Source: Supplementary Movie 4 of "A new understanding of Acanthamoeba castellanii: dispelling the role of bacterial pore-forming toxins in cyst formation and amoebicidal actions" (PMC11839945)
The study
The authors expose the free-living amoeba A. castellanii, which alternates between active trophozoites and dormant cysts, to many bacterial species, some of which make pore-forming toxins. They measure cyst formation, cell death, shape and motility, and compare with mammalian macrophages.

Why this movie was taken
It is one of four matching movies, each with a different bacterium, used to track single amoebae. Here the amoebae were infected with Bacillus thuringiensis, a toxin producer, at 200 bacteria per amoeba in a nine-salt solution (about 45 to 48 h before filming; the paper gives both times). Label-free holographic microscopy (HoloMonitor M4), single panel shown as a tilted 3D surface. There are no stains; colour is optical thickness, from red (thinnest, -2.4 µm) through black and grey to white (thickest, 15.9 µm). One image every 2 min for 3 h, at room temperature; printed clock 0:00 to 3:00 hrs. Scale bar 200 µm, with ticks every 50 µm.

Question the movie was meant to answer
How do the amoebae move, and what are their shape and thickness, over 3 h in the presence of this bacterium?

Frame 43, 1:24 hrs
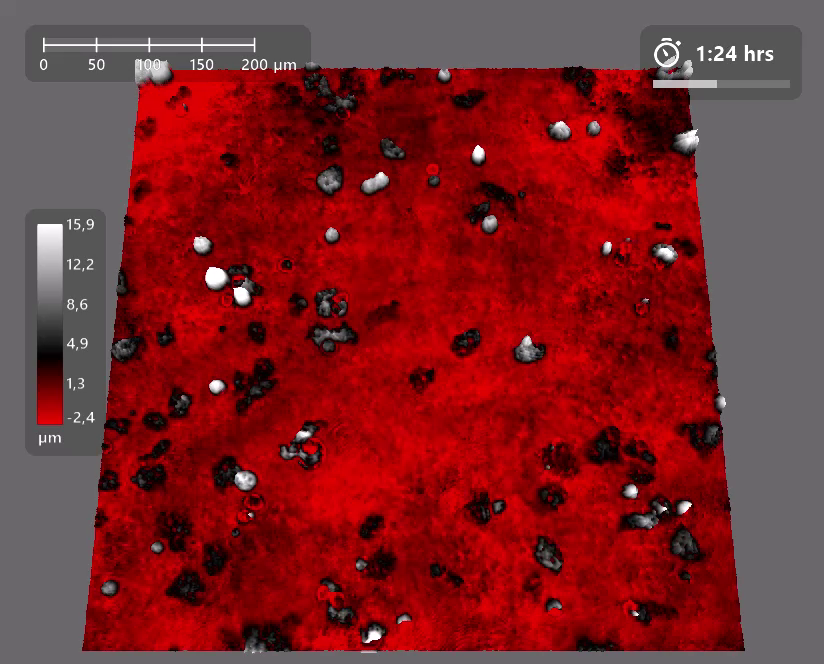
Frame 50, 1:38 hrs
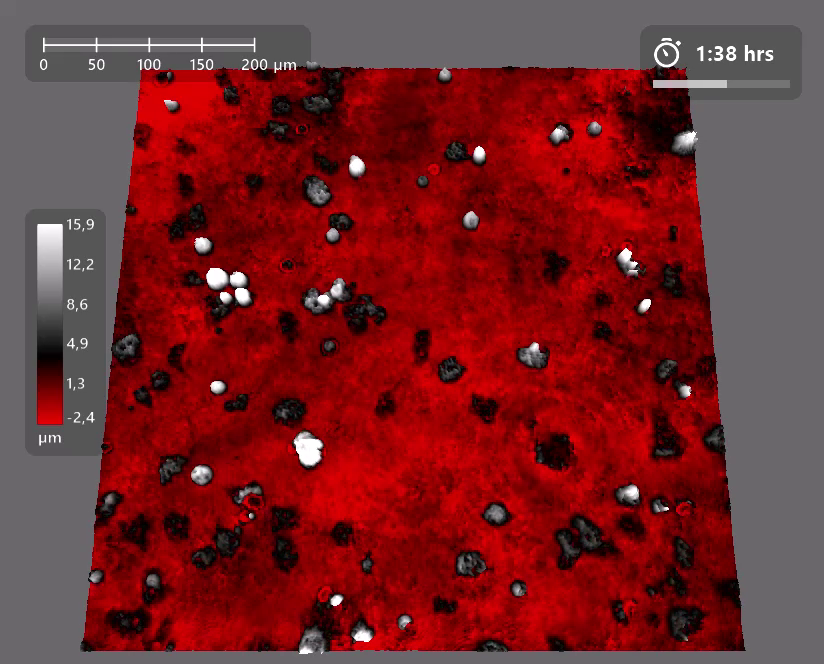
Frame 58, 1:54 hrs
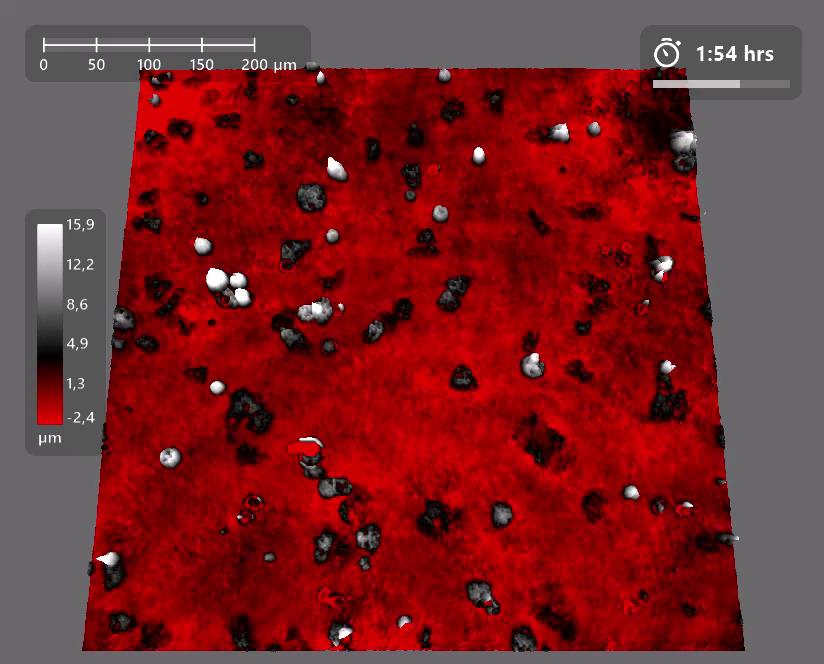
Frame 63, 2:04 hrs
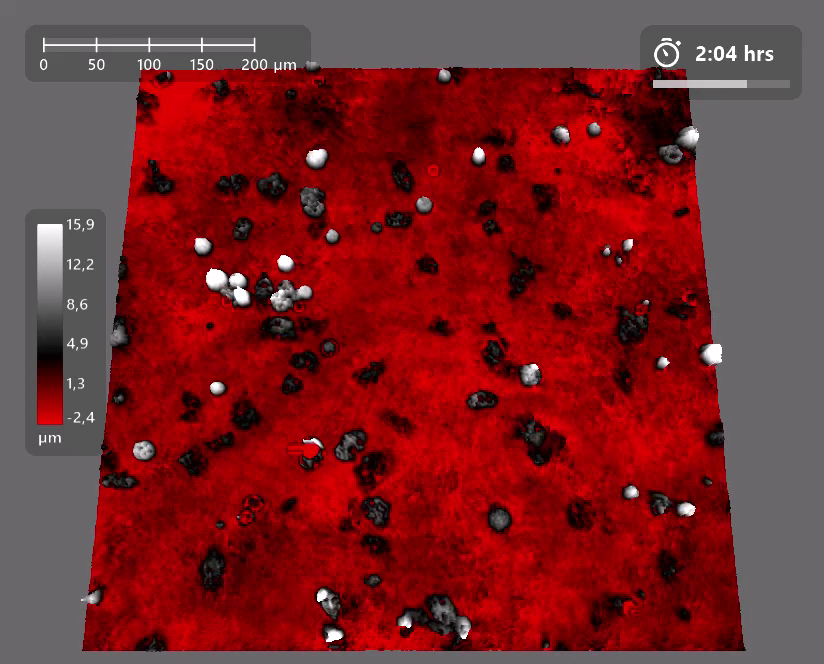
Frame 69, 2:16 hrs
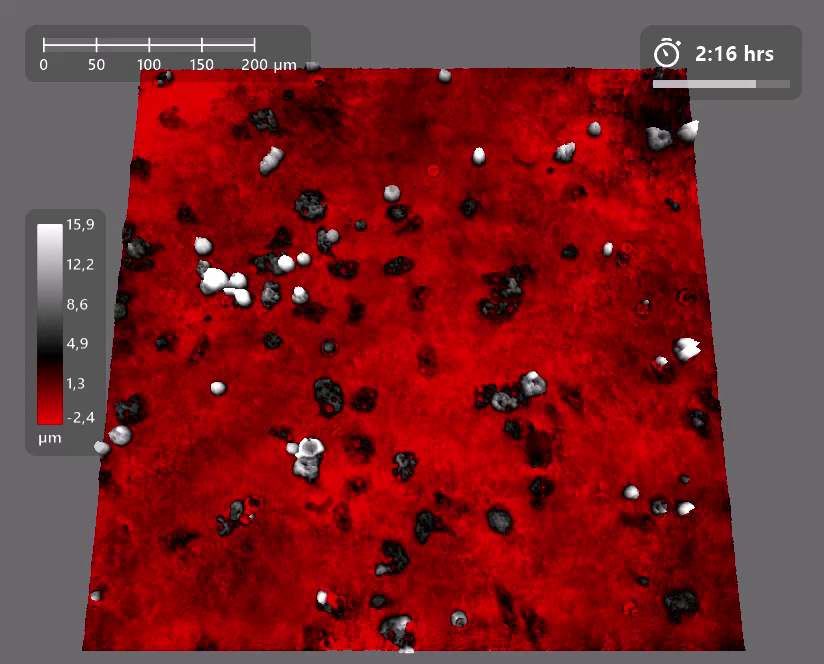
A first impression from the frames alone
A trophozoite closes over a compact body, rounds up and stays arrested for over 90 minutes. Seen: a flat amoeba reaches a compact body (about 12 µm) at 1:22-1:24. By about 1:32 one rounded cell occupies the spot. It hardly moves to 3:00, flattens slowly and releases no visible body, although neighbours press on it and leave. My earlier note found its summed optical thickness about equal to both partners. Established: Acanthamoeba engulfs large particles, and cannibalism of cysts or stressed cells is reported in free-living amoebae. Inference: this may be cell-in-cell uptake of a dead or stressed neighbour, with loss of motility afterwards. The encounter is unusual because most other contacts here are released within minutes. Wrapping or stacking would look the same from above.

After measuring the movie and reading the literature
An amoeba absorbs a small round body, then stops
In one encounter a crawling amoeba covers a small round body and the two become a single rounded cell, probably by one taking up the other, which then stays in place and slowly flattens for the last hour and a half without visibly letting the body go.

The encounter is real, but it is one event, and the tests that would settle it (membrane dye, labelled partners, z-sections) cannot be run on this film.

A small round body, about 12 µm across, drifts through the front of the field. At frames 25-26 a flat amoeba lies over it, and by frame 27 it is free and unchanged. This shows what a harmless overlap looks like.

At 1:24-1:26 a second flat amoeba reaches it, and they do not part. By 1:32 there is one rounded cell. The pair summed to about 3,400-3,700 in optical thickness, the united cell to about 3,200-3,460 and then mostly 2,930-3,260 to the end. Neighbours press on it twice and leave, and the sum returns. No object is seen leaving. It moves about 7 µm in 88 min.

The sum is weaker evidence than it looks. The released overlap gave the same value, and 38 of 106 measurements of isolated objects also reach 3,000. The case rests on following the partners and on the peak. The body alone stood 9.3-11.4 above background; the united cell falls to 7.4-8.8. Optical thicknesses add, so a rigid, intact body on, under or in the cell should have kept the peak higher. A body carried elsewhere stays bright. This argues against stacking and against an intact enclosed cyst. It fits uptake of a soft cell, or fusion or tight adhesion of two cells.

All 41 flagged disappearances of compact bodies in the four movies were inspected. Two of 41 look like lasting unions with loss of the body: this one and one with V. anguillarum, where a body fades into a ring-shaped amoeba by about frame 33 and is not seen again by frame 45. That amoeba keeps moving. Arrest therefore followed in 1 of 2, and static rounded cells occur with no uptake identified. The claim that the meal causes arrest is unsupported, and whether the body was dead or stressed is untested. Neither event is specific to this bacterium.

The paper does not report it: the text, Fig. 2, supplementary text and Supplementary Fig. 2 give population shape, death and motility. The nearest paper opened, a review of cell-in-cell events, covers the general kind but, in the passages read, no Acanthamoeba. What is left is one timed, measured example of probable uptake (about 55%), of a known kind.

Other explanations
Fusion or lasting tight adhesion of two living cells, the body re-spreading against its partner: about 20%. For: level sum, slow flattening to one even disc. Against: no boundary or second moving part in 94 min.

One partner left unseen within a 2 min gap and a single cell rounded up or settled: about 10%. For: the united cell's sum lies within the single-cell range. Against: the sum is 2.5-3 times the body and about 1.5 times the flat amoeba at frames 39-41; no departing object is seen in consecutive frames.

Wrapping or stacking of an intact cyst: about 8%. For: same look at frames 44-46. Against: final peak 7.4-8.8 against the body's 9.3-11.4; no cyst induction by B. thuringiensis in the paper.

Coincidental rounding or encystment: about 7%. For: static rounded cells occur elsewhere with no uptake identified. Against: this cell gets thinner and wider, the opposite of encystment.

Unwrapping artefact: explains the white edge at frames 45-46, not the later frames.

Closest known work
PMC10980697 (Cell-in-cell phenomena across the tree of life, 2024; opened): reviews whole cells taken in by others, dead or alive, and mentions amoebae through Dictyostelium phagocytosis genes. Same: the kind of event. Differs: the passages returned contain no Acanthamoeba, no film and no arrest of the eater. Left as new: one timed Acanthamoeba example with optical measurements, uptake itself inferred.

PMC10558758 (Naegleria fowleri interactions, 2023; opened): no match for 'cannibal' or 'engulf', so not a precedent.

PMC9283445 (A. castellanii encystment, 2022; not opened, abstract opening only): an alternative route to arrest.

PMC11839945 (source paper, opened): same movie, population motility only.

Cannibalism in free-living amoebae is general knowledge; five searches returned no Acanthamoeba example, which does not show that none exists.

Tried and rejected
The sum as proof of uptake: rejected. A released contact gives the same sum and single cells often reach it. Swap with a neighbour: not supported frame by frame. Volume steps in compact tracks: mostly adjacency, clusters, edges or unwrapping flicker. A second lasting union in the main movie (frames 36-86; 1,579 to 3,146-3,892) stays bright, lobed and mobile: probably carrying. A candidate in movie 3 (frames 48-67): small bodies are seen free again at frame 67, so not counted. Among the 41 flagged endings the rest looked like drift, carrying, clusters, ring cells or flicker. Threshold-only volumes undercounted flat cells.

